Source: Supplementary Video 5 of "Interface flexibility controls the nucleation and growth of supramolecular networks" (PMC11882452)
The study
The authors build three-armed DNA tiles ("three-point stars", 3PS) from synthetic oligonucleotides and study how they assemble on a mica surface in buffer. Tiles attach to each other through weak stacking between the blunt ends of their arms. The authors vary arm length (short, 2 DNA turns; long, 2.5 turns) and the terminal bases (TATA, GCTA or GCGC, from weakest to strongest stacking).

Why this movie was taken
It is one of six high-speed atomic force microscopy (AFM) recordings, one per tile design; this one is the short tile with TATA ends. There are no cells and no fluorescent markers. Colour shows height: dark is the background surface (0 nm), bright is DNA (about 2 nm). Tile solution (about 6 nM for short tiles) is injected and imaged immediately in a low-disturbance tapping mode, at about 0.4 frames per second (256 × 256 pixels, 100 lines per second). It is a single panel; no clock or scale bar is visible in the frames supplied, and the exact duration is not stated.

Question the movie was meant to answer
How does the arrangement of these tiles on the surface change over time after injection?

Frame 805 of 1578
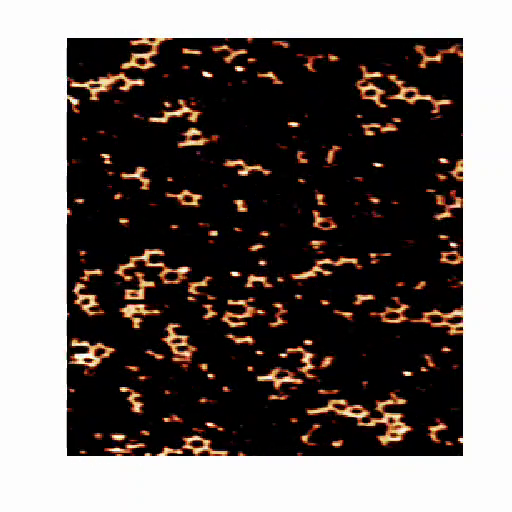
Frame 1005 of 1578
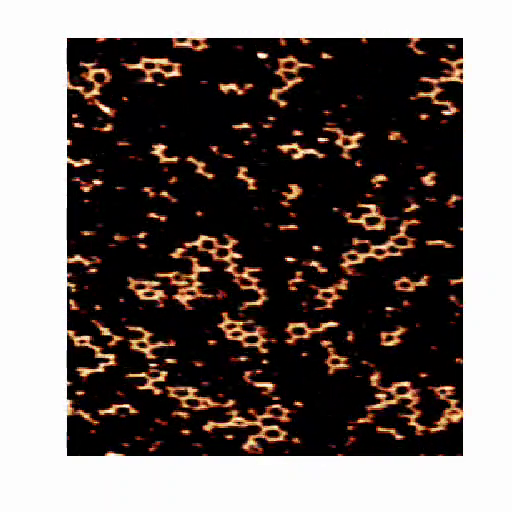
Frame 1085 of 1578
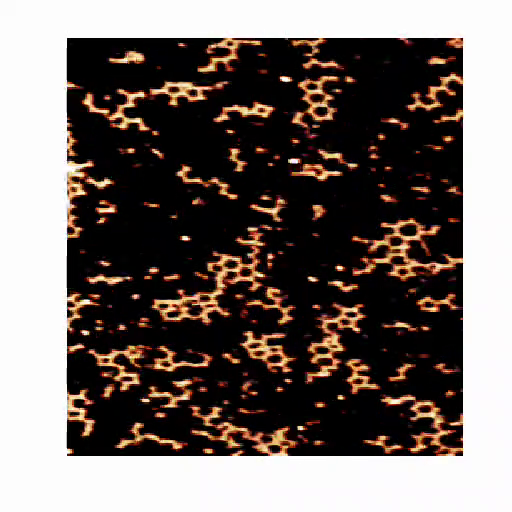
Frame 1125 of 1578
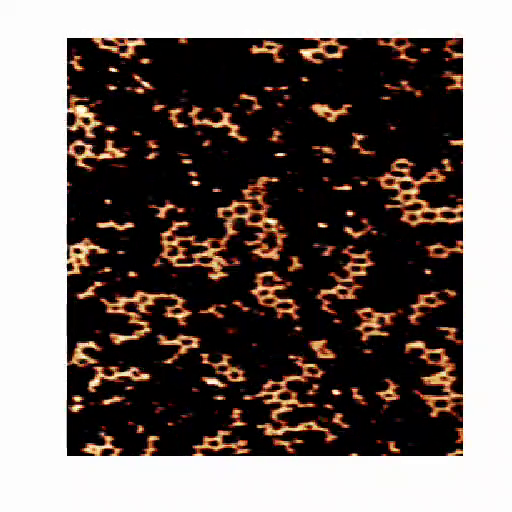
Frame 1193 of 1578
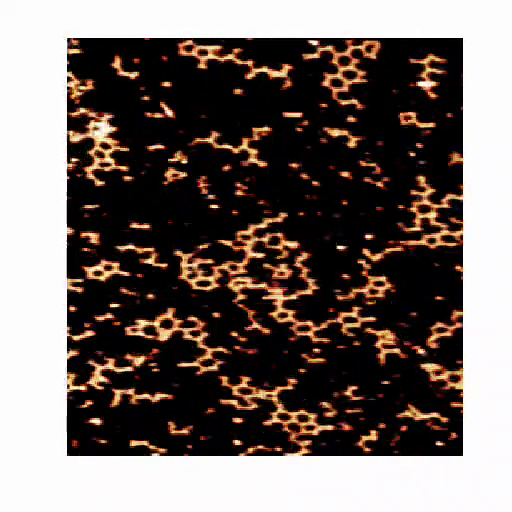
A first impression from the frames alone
At matched DNA coverage, the briefly seen area holds more closed honeycomb pores than the watched field. Seen, per the notes: frame 760 has about 23% DNA-height area and over 100 closed pores. The watched field has about 11% and 15 pores at that time. It reaches about 23% only around frame 1557, with about 80 pores and a stringy shape. Low coverage therefore explains most of the gap at frame 760 but perhaps not all of it, because some extra order remains at equal coverage. Inference: repeated scanning may break weak TATA contacts as they form. Alternatively, the other area may have filled faster or started at higher density, or the frame may come from another time or sample. If the tip matters, the watched field understates the equilibrium order of the weakest-stacking tile.

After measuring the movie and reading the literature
One stray frame shows a more ordered network
A single frame from a patch of surface outside the filmed area shows about a third to a half more closed rings than the filmed patch had at the same amount of DNA, but one snapshot cannot tell whether the scanning probe held the filmed patch back or the other patch simply filled first.

What cannot be tested comes first: there is one unwatched frame from one area, no metadata, and no second example in the five other movies. The cause of the difference is therefore open.

Short TATA tiles join through the weakest blunt-end stacking in this set. In Video 5 they settle on mica, form chains and slowly close into honeycomb rings. At frame 760 the view briefly shows a different patch with larger compact islands. The frame before is dim, with a tall object in the corner; the frame after shows the old field, shifted but 78% shared. The frame belongs to a repositioning.

The matched comparison holds for this frame. It has 0.229 coverage and 96 closed pores, while the watched field then has 0.11 and about 14. When the watched field reaches the same coverage it has 66 +/- 6 pores, at most 77 (47 correlated frames). Matching strand length gives a mean of 74. Islands are more compact: 1.73 adjacent pores per pore against about 0.85 late in the movie, with the same lattice size. Scaling thresholds to each frame's brightness, or blurring frame 760, keeps the gap at loose thresholds. At strict ones it falls within the watched range. Locally, 9 of 9 windows exceed the watched mean but only 3 of 9 exceed the watched maximum.

The tip explanation is possible, since scanning can suppress weak assemblies, and density in Supplementary Fig. 19 steps up across gaps of unstated cause. The one internal test gave a null result: strips newly exposed by seven field shifts were denser in 4 of 7, mean ratio 1.03. That test is weak, because drift may have exposed the strips earlier. Short TATA also reaches compact order under HS-AFM in Supplementary Fig. 19. A patch that filled or nucleated earlier explains the frame at least as well, and a frame from another sample cannot be excluded, though it matches no decoded frame of the other movies.

The ordered state is already in the paper, in dense short-TATA networks after overnight assembly and compact islands at half concentration. The passages read say the tapping mode reduces interference and make no scanned-versus-unscanned comparison. What is left is a small, real detail: one area ahead of the watched one at equal coverage. The decisive test is pore count against coverage in many scanned and unscanned areas of one sample.

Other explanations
The causes in 1 and 2 are compatible with the best explanation; 3-5 are alternatives to it.
1. Repeated scanning reduced deposition or closing of rings in the watched field (about 30%). For: PMC7496922 says a weak assembly, SAS-6, was suppressed by the tip; the unwatched patch has twice the coverage. Supplementary Fig. 19a density, read by eye, steps up across about 3 gaps in the record (near 430, 650 and 1030 s) and is flat or falling after some of them, but the cause of the gaps is not stated. Against: in the one test possible here, strips newly brought into view by 7 field shifts were denser than adjacent watched strips in 4 of 7 (ratios 0.71, 1.04, 1.05, 1.26, 0.88, 0.87, 1.41; mean 1.03), a null result. Against the whole old field the strips were denser in 5 of 7, mean ratio about 1.07. The test is weak, as drift may have exposed strips earlier. Short TATA itself reaches compact order under HS-AFM. Short GCGC and short GCTA reach 152 and 127 pores under continuous scanning, though with stronger ends.
2. Ordinary variation between areas or earlier filling, no tip effect (about 50%). For: one frame, one area; 6 of 9 local windows lie within the watched range. Against: 9 of 9 lie above the watched mean.
3. Frame from another time or sample (about 20%). For: no metadata; similar short GCTA geometry. Against: no match in 5 movies; placed at a repositioning.
4. Larger scan size (under 3%): excluded by the lattice cell.
5. Sharper or dimmer strands alone (about 7%). For: the gap is lost at strict thresholds. Against: it survives brightness scaling at 40-50% and blurring; islands are visibly larger.

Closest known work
PMC7496922 (opened, passages), nearest: HS-AFM tip effects measured on streptavidin-biotin on DNA origami; cites suppression of weak SAS-6 assembly. Same: scanning can disturb weak contacts. Differs: no tile network or pore-versus-coverage comparison.
PMC8548535 (opened, passages): SAS-6 assembly on mica by the same type of tapping HS-AFM; no scanned-versus-unscanned comparison in the passages read.
PMC8252642 (abstract only): finished DNA origami lattice varied little over more than 50 locations; different unit and stage.
PMC12058615 and PMC9853508 (abstracts only): DNA origami lattice ordering and dynamics.
Left as new: only the one-frame, one-area excess of closed pores at equal coverage for short TATA, cause unknown.

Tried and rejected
Larger scan size (lattice cell matches). Copy from another movie, including flips (no match). Overlap with the watched field (none found). Denser fresh strips after field shifts (null). Pure contrast or strand-width effect (gap survives scaling at 40-50% and blur, lost at 60-75% unblurred). A first ellipse fit of neighbour spacing was unstable, replaced by checks. A first all-movie scan returned nothing, rerun as checks.

